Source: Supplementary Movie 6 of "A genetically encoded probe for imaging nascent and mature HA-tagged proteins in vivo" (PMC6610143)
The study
The authors build a single-chain antibody fragment (the HA frankenbody, FB) meant to bind the short HA epitope inside living cells, fuse it to different fluorescent tags, and test in several cell types and in zebrafish embryos what it can be used to image.

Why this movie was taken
It is part of a test of the mCherry version of the probe (FB-mCh) with a translation reporter. Living U2OS cells were transiently transfected with FB-mCh and smHA-KDM5B-MS2, which encodes the protein KDM5B with a 10×HA tag at its N-terminus. Puromycin, a translation inhibitor (0.1 mg/mL), was added at 1 min 40 s, right before frame 11. One grey-scale panel shows FB-mCh only (brighter means more probe); mRNA is not shown. Each time point was taken as 13 z-planes 0.5 µm apart, probably shown as a maximum projection. Frames are 10 s apart, 60 frames, clock 00:00:00 to 00:09:50 (h:min:s). Field of view 66.56 µm across; scale bar 10 µm.

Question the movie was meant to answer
Does the distribution of the FB-mCh signal in the cell change after puromycin is added, and if so how, where and how soon?

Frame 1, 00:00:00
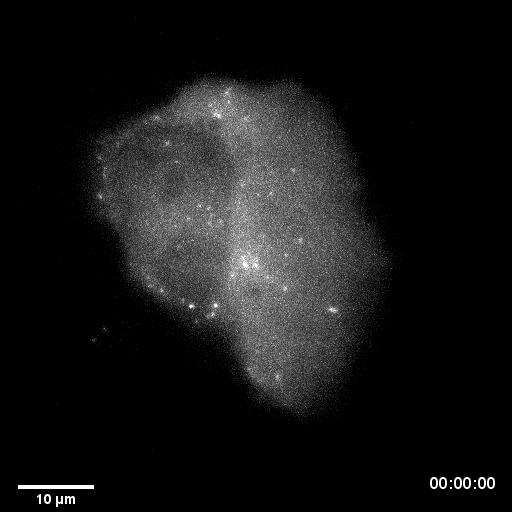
The U2OS cell here is making HA-tagged KDM5B, and FB-mCh reports where the tag is. Ribosomes reading the reporter mRNA produce the 10×HA tag first, because it lies at the N-terminus, so each growing chain can bind several probes while the rest of this long protein is still being made. An mRNA carrying several ribosomes should therefore concentrate enough FB-mCh to appear as a spot above the unbound probe. Puromycin mimics the end of an aminoacyl-tRNA: the ribosome joins it to the nascent chain, which is then released early. If a spot is a translating polysome, its tagged chains should diffuse away and the spot should fade, whereas probe in aggregates or lysosomes should persist.

No drug is present yet. FB-mCh fills the cytoplasm diffusely, and about 40 puncta stand out from it, including a bright central cluster and several near the cell margin. These are plausibly translation sites, but without an mRNA channel this frame cannot prove it, and the brightest could be something else. The dim area on one side, about 17 µm wide, probably holds the nucleus, which takes in less probe; the sharp brightness step beside it is then the edge of the nucleus against thick cytoplasm. Probe-filled cytoplasm runs round its top without a break, so this is most simply one cell, although an overlapping neighbour cannot be excluded.

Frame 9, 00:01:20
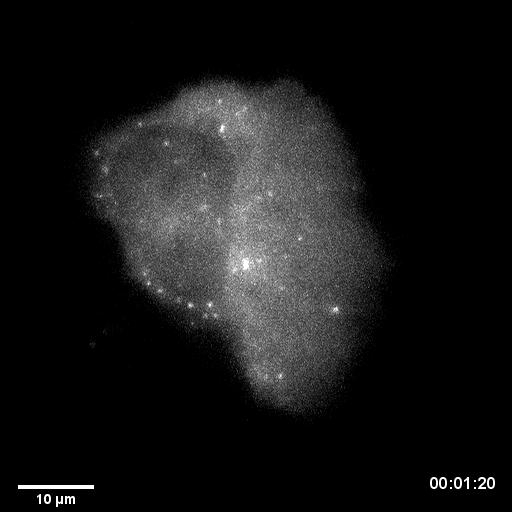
The cell keeps its FB-mCh puncta throughout this drug-free interval, which sets the baseline for judging puromycin. The central cluster beside the nucleus, the row along the thin margin of cytoplasm and the bright spot out in the broad cytoplasm all last the full 80 s and stay within about 1 µm of their starting places. Ongoing translation would allow this, because new tagged chains start as finished ones leave, but stable aggregates would look the same. Slow movement fits large, crowded or tethered particles better than freely diffusing protein.

One bright spot near the top of the cell stays nearly still for a minute, then shifts inward by about 1.7 µm in the last 20 s, most of it in a single 10 s step, perhaps by transport or a brief release from a tether. Fainter puncta over the dim nuclear side come and go, and several are less distinct now; with no drug yet, this is probably normal fluctuation or focus. The dim side shows two oval areas separated by a brighter strip. They could be two nuclei, or one large nucleus about 24 µm long crossed by a strip of cytoplasm lying above or below it.

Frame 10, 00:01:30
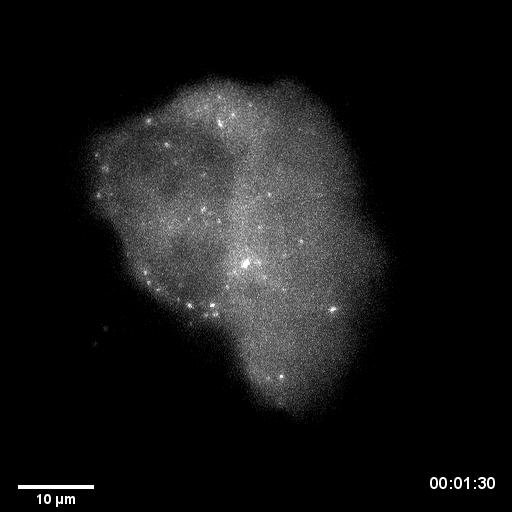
The cell still holds its FB-mCh puncta in this last frame before puromycin, so any later loss can be judged against a population that was not already declining: about 36 stand out now, close to the 34 to 46 seen in every earlier frame. The central cluster, the marginal row and the bright spot out in the broad cytoplasm all remain. Several fainter puncta around the dim areas are more distinct than 10 s ago, which supports the earlier reading that their dimming was fluctuation or focus rather than loss of tagged chains.

Most matched puncta move about 0.5 µm or less, while one at the upper margin appears to slide roughly 1 µm. A free protein would probably cross much of the cell in 10 s, so the probe here is held on something large or tethered. Polysomes fit, and so do aggregates or vesicles. The bright spot near the top has moved back outward by about 0.5 µm, so its earlier inward shift looks more like local wandering than sustained directed transport.

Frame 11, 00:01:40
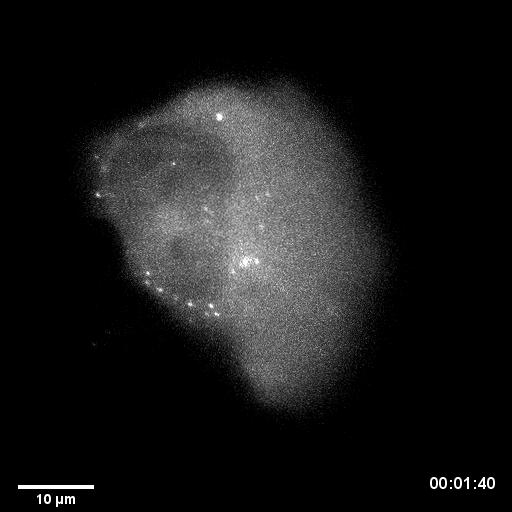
Puromycin has just entered the medium, and the cell shows its first abrupt loss of FB-mCh puncta, from about 36 to 22, though the loss is uneven. The broad cytoplasm loses the bright spot that had lasted the whole baseline, along with the one near its lower tip and several fainter ones; a steady spot over the nuclear side goes too. The row along the thin margin stays sharp, the central cluster persists but looks more broken up, and the spot near the top is rounder and about as bright as before.

Early release of tagged chains could empty a polysome, but the drug must first cross the membrane and reach the ribosomes, so loss of some spots within 10 s would be very fast. The cell's outline is also softer and its diffuse signal about 9% brighter, so adding the drug has probably shifted focus and taken some puncta out of the imaged volume. The surviving puncta are either polysomes not yet affected or puromycin-resistant structures. Whether the lost spots return should separate release from refocusing.

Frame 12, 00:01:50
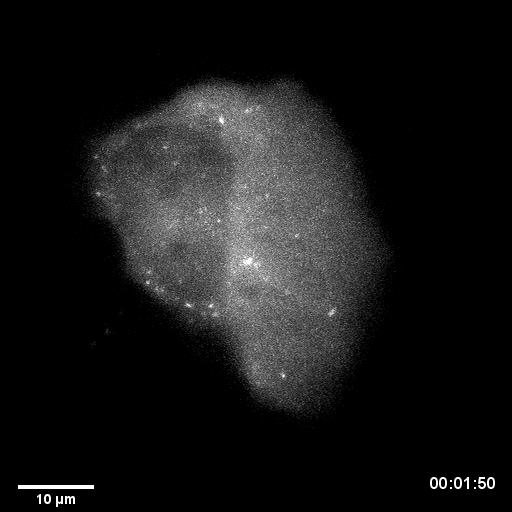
The cell shows no clear puromycin response yet, about 10 s after the drug went in. About 31 puncta are visible again: the bright spot in the broad cytoplasm and the one near its lower tip are back within about 0.5 µm of where they were, and the outline is crisper. A polysome emptied by early chain release would not refill within 10 s in the inhibitor's presence, so the losses at 1 min 40 s were mostly a focus shift from adding the drug, not released HA-tagged chains.

FB-mCh therefore still sits on slow, concentrated structures. The central cluster persists and looks more compact, and the spot near the top has moved only about 0.5 µm. Several puncta in the marginal row are dimmer or blurrier than 10 s ago, and the returned bright spot has about 70% of its contrast before the drug; that could be the first release of chains, but incomplete return of focus explains it equally well. Probably too little puromycin has reached the ribosomes so far. A sustained loss across the whole cell, with focus steady, would be the real sign of release.

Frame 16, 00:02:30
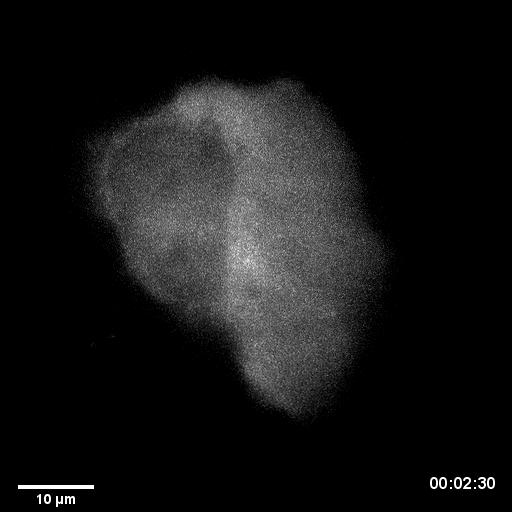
Puromycin now appears to be reaching ribosomes throughout the cell: the FB-mCh puncta fade step by step, from about 31 at 1:50 to 14 at 2:00, 4 at 2:10 and almost none by 2:30, 50 s after the drug went in. The loss runs together over the nuclear side and in the broad cytoplasm. By 2:00 the marginal row and lower-tip spot have dimmed sharply. The central cluster shrinks to a single point, and it, the bright spot in the broad cytoplasm and a pair near the top sink into the background last. Starting brightness alone does not explain this order, because a marginal spot as bright as the late ones before the drug fades by 2:10; the number of ribosomes or local drug arrival may also differ.

This is the sustained loss expected if puromycin releases nascent chains, with their bound probe, to diffuse away. In other cells, puncta of a similar nascent-chain reporter also disappear within minutes of puromycin (PMC7490010). Aggregates or lysosomes should have persisted, so most puncta were probably polysomes. Bleaching fits poorly, because the diffuse probe has lost less than a tenth of its signal. A small focus change may exaggerate the dimming at the thin margin, since specks outside the cell dim as well, but the nuclear edge and cell outline keep their place, so gross defocus is not the cause. The central haze is probably probe in thicker cytoplasm beside the nucleus.

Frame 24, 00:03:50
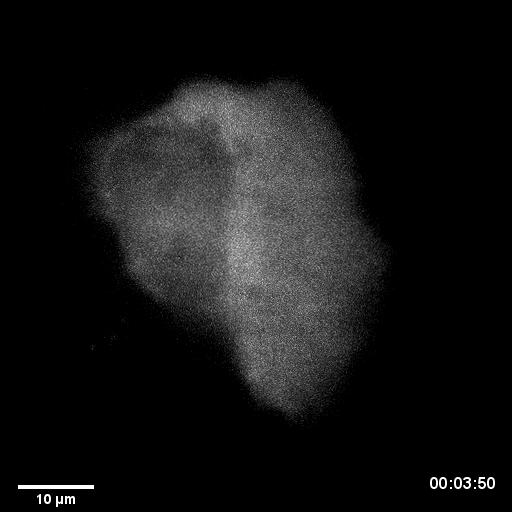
Puromycin now holds translation of the HA-tagged reporter below what FB-mCh can reveal, and the loss extends nearly to the last residue. The bright, grainy core of the central haze is still visible at 2:40, then flattens by about 3:00 into a smooth band of thick cytoplasm along the nucleus. That corrects my earlier reading: part of the haze was probably a few remaining tagged chains or unresolved sites. A faint punctum also shows at 2:40 and 2:50 where the brightest marginal spot had been, at about 40% of its former contrast, and is gone by 3:00.

No bright puncta reform over the next 50 s, as expected if any newly started chains are also cut short. The specks outside the cell are partly back in focus while the puncta are not, which makes refocusing a poor explanation. The diffuse probe persists, down by a little over 10% since 1:50, a loss too small to hide the puncta, so dispersal still fits better than bleaching. The dim, probable nucleus does not visibly fill, so there is no sign that the released probe gathers there; spread through the cell, it would probably be too dilute to notice.

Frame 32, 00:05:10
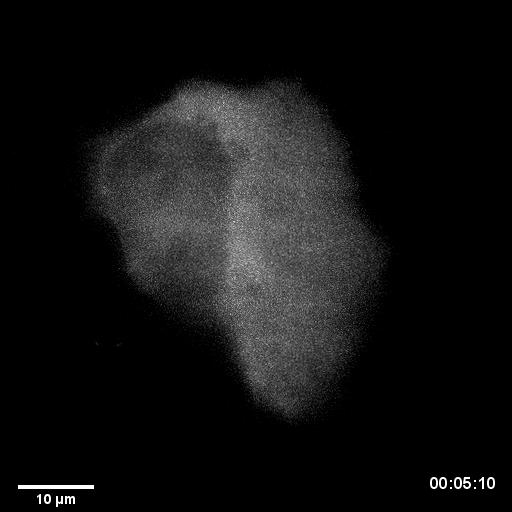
The cell stays in the puromycin-arrested state, with no bright FB-mCh puncta returning up to 3.5 min after the drug was added. The probe remains diffuse, the band beside the nucleus persists without a grainy core, and the dim, probable nucleus does not fill. A few small pockets beside it exclude the probe throughout, probably vesicles or other organelles. One very faint speck recurs in the thin margin beside the nucleus, about 1 µm from a punctum seen before the drug and with roughly a third of its contrast. It could be a little trapped probe, a membrane fold or a residual site. The margin that carried the row of puncta is also slowly dimming, well after the row itself went.

The lack of recovery suggests that the drug is still acting. Puromycin does not directly stop ribosomes from starting on an mRNA, but each new chain is probably cut off before enough tag has built up to show. Timing supports early release too: KDM5B with a ten-epitope tag of this kind is roughly 1,870 amino acids long, and a speed of about 10 amino acids per second has been reported for a matching FLAG-tagged reporter (PMC6816579), so ribosomes simply finishing their chains would need about 3 min to clear the mRNA, whereas almost all puncta vanished within 50 s.

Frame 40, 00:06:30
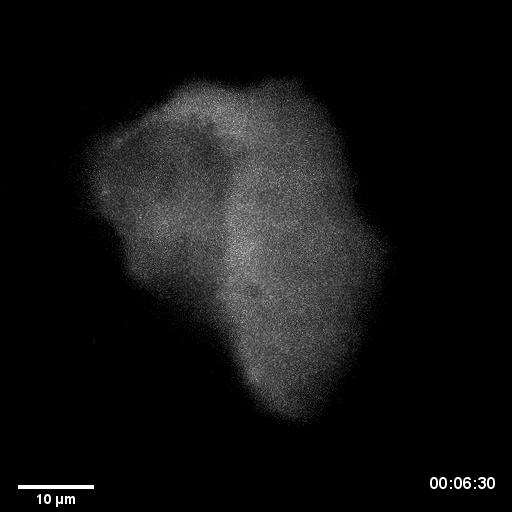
Translation of the HA-tagged reporter stays shut down almost 5 min after puromycin was added, and the cell does not regain its bright FB-mCh puncta. The diffuse probe, the band beside the nucleus and the small probe-excluding pocket beside it all persist. The faint speck in the thin margin recurs in most frames; it is far weaker than the original puncta and does not grow, so it is not evidence of recovery.

The cell edge where the row of puncta had been now dims and draws in by 1 to 2 µm, while the outline elsewhere changes less. This is probably a local thinning or retraction of the margin, although a drift of focus away from the lowest cytoplasm could contribute. It follows the loss of the row by minutes, so it cannot have caused it.

The probable nucleus stays dim. KDM5B is known to be a nuclear protein, so full-length tagged copies should carry bound probe there. Little such protein had probably built up before the drug, and chains cut short by puromycin would probably lack much of the KDM5B sequence that directs nuclear import.

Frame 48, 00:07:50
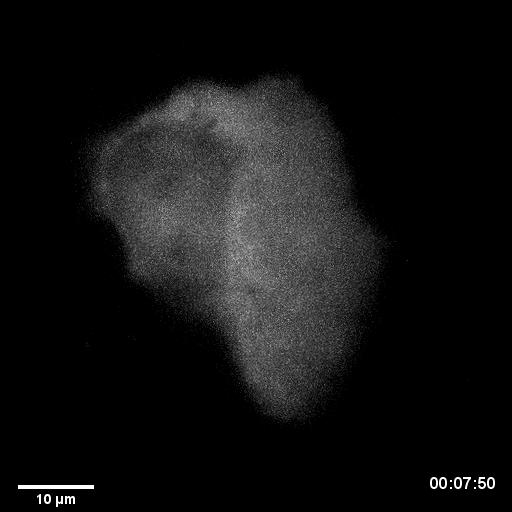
The cell shows no visible recovery of HA reporter translation a little over 6 min after puromycin was added: no bright FB-mCh puncta re-form. The probe stays spread through the cytoplasm with no measurable loss of signal over this interval, so fading of the fluorophore is unlikely to be hiding large new polysomes, although very weak sites could still be missed.

The faint speck in the thin margin is weaker and lost in the background in single frames by 7:50. It has also crept about 1 µm along the margin since about 5 min, so it is more likely carried by the cell than fixed outside it.

The nuclear side shows a small probe-poor patch in each of its two dim areas, both in place since before the drug. They may be nucleoli, which would fit a nuclear identity for the whole dim side, or organelles lying over it; neither is a translation response. This region does not clearly fill with probe, so there is no visible nuclear build-up of tagged protein. The drawn-in margin beside it has not recovered.

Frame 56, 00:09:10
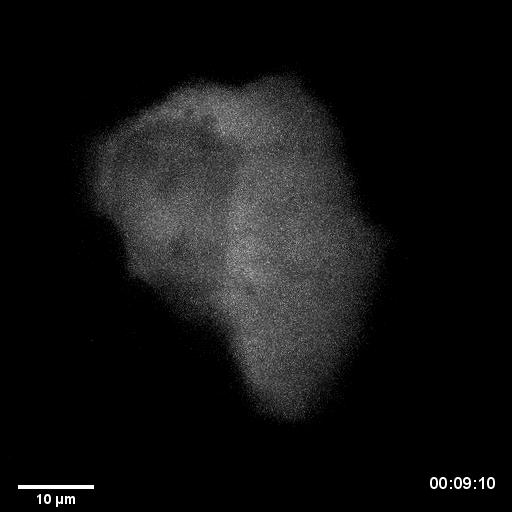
The cell remains in the same puromycin-arrested state 7.5 min after the drug was added, with FB-mCh still diffuse and no bright puncta re-forming. The movie shows only that no reporter mRNA carries enough tagged chains to stand out, so ribosomes may still start chains that puromycin soon cuts off. The mRNAs themselves are not imaged and could well be intact.

The faint speck in the thin margin is still detectable when neighbouring frames are combined, a little further along the margin, so a small drug-resistant residue remains possible. The probe-poor patches in the nuclear region stay in place. The cell does not round up or collapse: most of its outline is kept, and the margin that had drawn in beside the nucleus moves part of the way back. Gross collapse therefore does not explain the lost puncta.

The nuclear region is slightly less dim relative to the cytoplasm than before, by about a tenth, and its edge is softer. That is probably a change of focus that lets more cytoplasm overlap it, because little new tagged protein should be made now.

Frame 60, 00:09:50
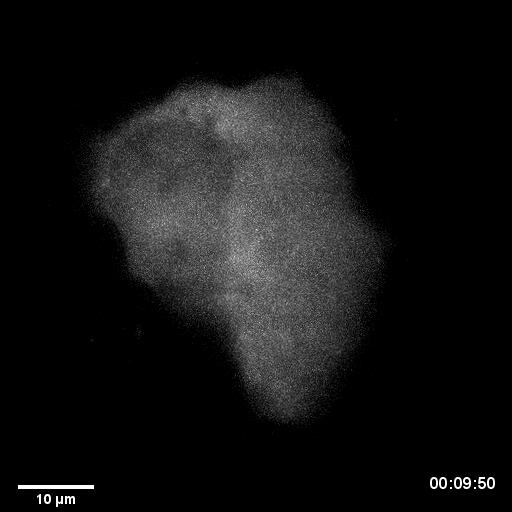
The cell ends the movie still under the puromycin block, just over 8 min after the drug was added: FB-mCh remains diffuse, no bright puncta re-form, and the probable nucleus stays dimmer than the cytoplasm. The band beside the nucleus and the probe-poor pockets only vary in sharpness.

The very faint speck in the thin margin is clear again at 9:30 and 9:50. Since about 3 min it has kept roughly a third of the contrast of the punctum once nearby and has crept nearly 2 µm along the margin without growing, so it is probably a small residue or membrane fold carried with the cell, not renewed translation.

Overall, FB-mCh goes from puncta to diffuse throughout the cell within about 50 s, and the change lasts, although the diffuse signal also ends about a sixth lower than before the drug. That fits nascent HA-tagged chains leaving polysomes, with no sign of large drug-resistant aggregates. Without an mRNA channel or a mock-treated cell in this movie, polysome identity remains an inference.

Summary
In this U2OS cell, ribosomes translating the reporter mRNA make the 10×HA tag first, so each unfinished KDM5B chain can bind several FB-mCh probes. An mRNA carrying several such chains should appear as a spot above the diffuse, unbound probe. From 0:00 to 1:30, 34 to 46 puncta are visible at a time, most moving 0.5 µm or less in 10 s, as expected of large or tethered particles. When puromycin is added at 1:40, some puncta vanish, but most return at 1:50, so that loss was mostly a focus shift. The puncta then fade for good: about 31 at 1:50, 14 at 2:00, 4 at 2:10 and almost none at 2:30. The last graininess in the central haze and a remnant in the marginal row are gone by about 3:00. Puromycin is known to release unfinished chains, which would let bound probe disperse. FB-mCh then stays diffuse to 9:50, with no bright puncta re-forming; one faint speck in the thin margin persists. Minutes after the puncta have gone, the margin beside the nucleus draws in by 2 to 3 µm and then partly recovers.

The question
Yes. FB-mCh changes from bright cytoplasmic puncta to a diffuse distribution, in the central cluster beside the nucleus, along the thin margin and in the broad cytoplasm. The sustained loss is evident by 2:00–2:10, 20–30 s after puromycin, and nearly complete by 2:30, 50 s after. It lasts to 9:50, and the probable nucleus stays dimmer than the cytoplasm. The movie answers clearly whether, where and how soon the distribution changes; compare 0:00–1:30 with 2:00–3:50, discounting the focus shift at 1:40. It answers only partly why. The diffuse signal falls by only about a sixth overall, which argues against simple bleaching, and chain release fits well, but there is no mRNA channel or mock-treated cell here. Companion movies support release: FB-GFP puncta in an untreated cell last for 9:50, whereas FB-GFP and FB-Halo puncta fade after puromycin with a similar blur when it is added.

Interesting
1. Before the drug, puncta line up along the thin rim of cytoplasm around the probable nucleus and stay close to it. Reporter mRNAs might be tethered or translated there, or the thin, dim rim may simply confine them and make them easier to see. Confidence is low. Imaging the MS2-tagged mRNA with a membrane or cytoskeletal marker would test this.

2. The central cluster beside the nucleus is among the last sites to disappear and first shrinks to a point. It could be several polysomes grouped together, or a less accessible or more slowly released pool. Brightness alone is not enough, because a very bright marginal spot fades sooner. In the companion FB-Halo cell a similar cluster beside the nucleus outlasts the other puncta by minutes. I am confident that it disappears late, much less so about why. Single-mRNA counting and intensity fits that correct for starting brightness and focus would separate grouping from slower release.

3. The probable nucleus stays dim, although KDM5B is known to be nuclear. Little full-length protein may have accumulated, or the probe may enter nuclei poorly. Its contrast with the cytoplasm softens slightly after about 7:50, probably through focus. Whether the two dim areas are one large nucleus or two, and whether the field holds one cell, is also not proven. Confidence is moderate that no build-up occurs, low on the cause. A DNA stain, a membrane marker, HA immunostaining and longer drug-free imaging would help.

